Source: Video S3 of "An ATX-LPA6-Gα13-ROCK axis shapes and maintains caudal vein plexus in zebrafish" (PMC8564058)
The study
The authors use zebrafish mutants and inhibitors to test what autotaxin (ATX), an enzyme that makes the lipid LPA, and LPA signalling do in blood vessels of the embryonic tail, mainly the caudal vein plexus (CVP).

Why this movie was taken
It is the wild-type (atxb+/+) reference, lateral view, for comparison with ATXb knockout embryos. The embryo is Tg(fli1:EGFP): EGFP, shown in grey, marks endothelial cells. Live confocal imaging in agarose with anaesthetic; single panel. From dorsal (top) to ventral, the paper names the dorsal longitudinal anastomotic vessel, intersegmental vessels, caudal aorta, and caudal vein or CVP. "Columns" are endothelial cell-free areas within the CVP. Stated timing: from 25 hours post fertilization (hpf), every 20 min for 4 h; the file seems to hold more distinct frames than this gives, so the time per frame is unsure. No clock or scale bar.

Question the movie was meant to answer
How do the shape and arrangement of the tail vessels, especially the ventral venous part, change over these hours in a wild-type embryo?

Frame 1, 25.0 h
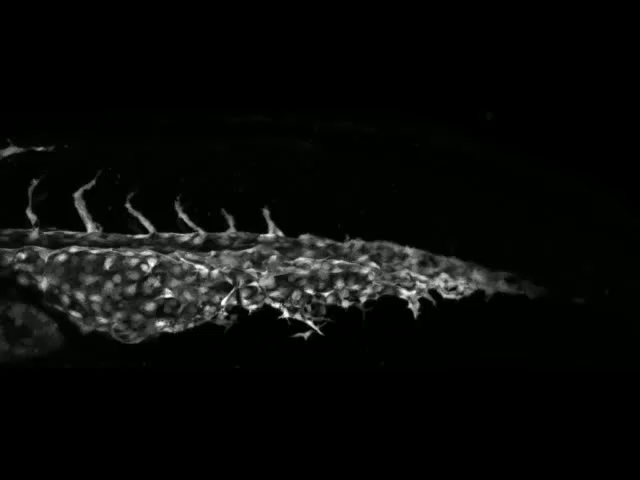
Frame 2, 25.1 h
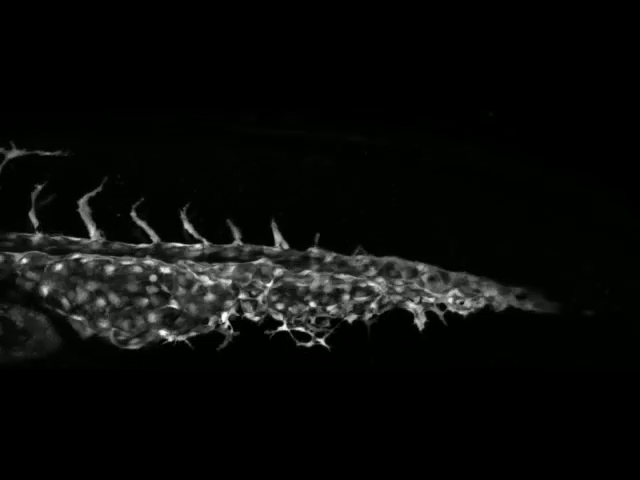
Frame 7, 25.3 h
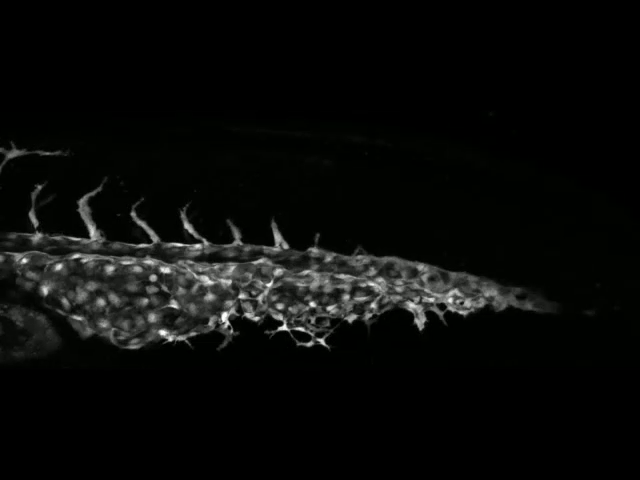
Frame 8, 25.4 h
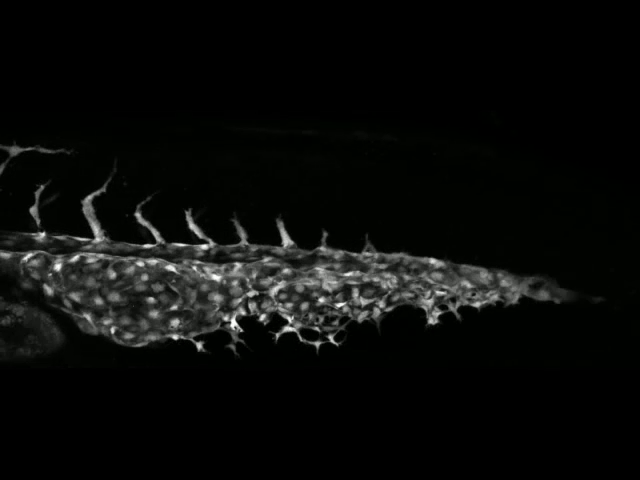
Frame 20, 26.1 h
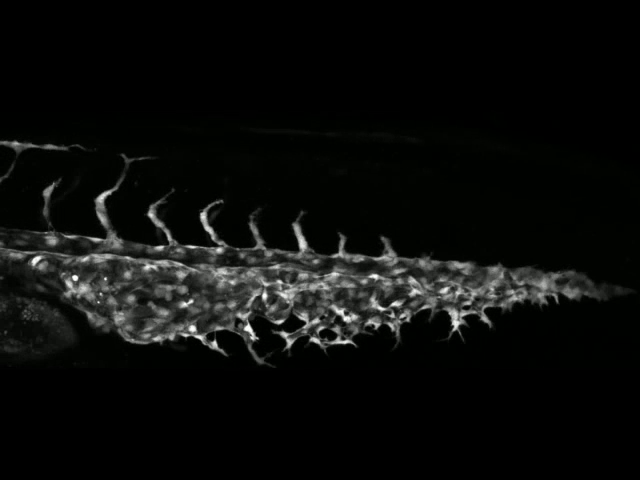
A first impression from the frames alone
The anterior venous sac retreats at both ends while the mesh grows behind it. Seen: at 25.0 h the sac is deep and broad, lies close to the yolk extension, and its smooth lower border reaches about the fifth vessel. By 28.7 h it is shallower, its smooth border ends near the third vessel, and a dark wedge separates its tapered front from the yolk. The yolk edge and intersegmental bases drift together, so drift alone does not explain the retreat relative to these landmarks. Known: posterior blood-island cells lie in this region and primitive blood cells enter circulation around this age. Inference: the sac could be emptying of blood cells and collapsing, its endothelium could be moving into the plexus, or contractility could be narrowing it. Emptying is an alternative the notes did not weigh. If the sac stays broad in the companion embryo, retained blood cells or poor flow could contribute to that phenotype as well as failed column formation.

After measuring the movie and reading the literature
Tail vein sac shrinks as mesh forms
In the one normal zebrafish embryo measured, the broad front part of the tail vein gets shallower and is partly replaced by mesh over four hours, while in the one mutant embryo filmed it does not, which fits the vein narrowing and splitting the authors already describe.

The cause of this retreat is not tested by the movie: blood cells, lumen, endothelial tracks and contractility were not recorded. What is seen is the shape change, in one wild-type embryo, and its absence in one mutant.

At 25 hpf the wild-type caudal vein is a broad sac behind the yolk extension. Four hours later it is shallower in front and replaced by mesh behind. The file contains 13 distinct images, matching 20 min over 4 h. I expressed positions against five intersegmental vessel bases. Depth under the second vessel falls from 101 to 73 px, mean depth between first and third from 91 to 69 px, and the deep part begins 0.85 of a vessel interval further back. A brightness-scaled threshold agrees (89 to 66 px). The yolk tip moves little against the vessels. By eye the smooth border retreats from about the fifth to the third vessel, while the region behind deepens from 94 to 106 px. The change is moderate and unsteady: maximum depth falls only from 112 to 97 px, and depth under the second vessel partly rebounds after 28 h.

In the ATXb-null lateral movie mean depth rises from 80 to 92 px and area by a third. That tail elongates too, so elongation alone is not enough. In cross-section the wild-type lumen visibly becomes several small profiles and the mutant's stays large. My automatic width did not register narrowing in the wild type. The two embryos already differ at 25 h and could not be matched by somite.

The authors' account fits best: constriction and subdivision proceed in parallel in wild type and large lumens remain without ATXb, with counts from four and five embryos. Their sections narrow and split in somites b-f, but the front-most section stays a single lumen, so subdivision explains the rear better than the front. LPA6- and ROCK-dependent constriction was shown at 36 hpf, not here.

Emptying remains open. Dim round cells look fewer late in the mutant sac although it stays big, but the count did not confirm it. Reducing flow leaves the vein unsplit, and ATX inhibition suppresses subdivision after flow resumes. Endothelial migration is untested.

What is left as new is small: the sac's front end withdraws from the yolk, visible in the paper's panels but not described in the text I read. Other studies opened in part cover sprouting and later remodelling.

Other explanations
1. Emptying of blood cells with passive collapse (about 15% as main cause of the front retreat; plausible contributor). For: dim round cells, presumably blood, fill the mutant sac early and look fewer late; blood enters circulation about this age (established knowledge); BDM, which lowers heart rate and flow, leaves the vein unsplit. Against: by eye the mutant sac loses such cells without shrinking. But the blob count did not show the loss (dim blobs 16 -> 15 mutant, 7 -> 11 wild type), so the point is not established and emptying is not excluded. Mutant heart rates are reported normal at 25, 27 and 29 hpf (Fig S4), though flow was not measured here.
2. Sac endothelium moving into the mesh (about 10% as main cause; can coexist). For: the mesh deepens as the sac retreats. No cell was tracked, so untested.
3. Drift, tail elongation, rotation or mounting (about 4%). Drift is corrected by ISV bases. The mutant tail also stretches (A-E 178 -> 207 px, from positions) without retreat. Rotation is not ruled out by a volume measurement, only made unlikely by the sections.
4. Threshold or brightness effect (about 1%). Wild-type brightness rises with time, which would enlarge a fixed-threshold outline; the scaled threshold agrees.

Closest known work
PMC8564058 (source, opened): nearest. Same series and process, including constriction with subdivision and its failure in mutants. Left over: only the position of the sac's front end and smooth border against ISVs, in one embryo.
PMC6026200 (opened, passages): sprouting at onset of circulation after 24 hpf, then flow-linked intussusception; anterior sac retreat not in passages read.
PMC10706262 (opened, passages): fli1a:eGFP with gata1:dsRed, imaged from about 28-30 hpf; later dorso-ventral retraction of the plexus up to 3 dpf; later stage, no anterior-sac retreat in passages read.
PMC8318303 (abstract only): flow-klf6a pruning of the caudal vein from ventral capillaries; a different step.
PMC7653363 (abstract only): slc39a5 loss gives red-cell accumulation in the CVP with delayed venous sprouting; bears on the retained-blood rival.

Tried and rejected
Thresholds 55 and 70: fail early, sac too dim. Scaled threshold 0.28: includes yolk in early wild-type images; failures at 26.33 h (both) and 26.67 h (0.36). First-gap detector for the smooth border: erratic between thresholds, replaced by reading by eye, so the rear retreat has no automatic measurement. One mutant ISV position (A at 25.33 h) was interpolated by hand because of a false peak. Blob count of dim round cells: no loss in either genotype; not validated on a visible case. Width in the wild-type section movie: no narrowing, erratic and plane not somite-locked for certain, so neither support nor refutation. Brightfield mmc2: too late, low magnification. Two searches on blood-island release: no direct match in titles or openings.

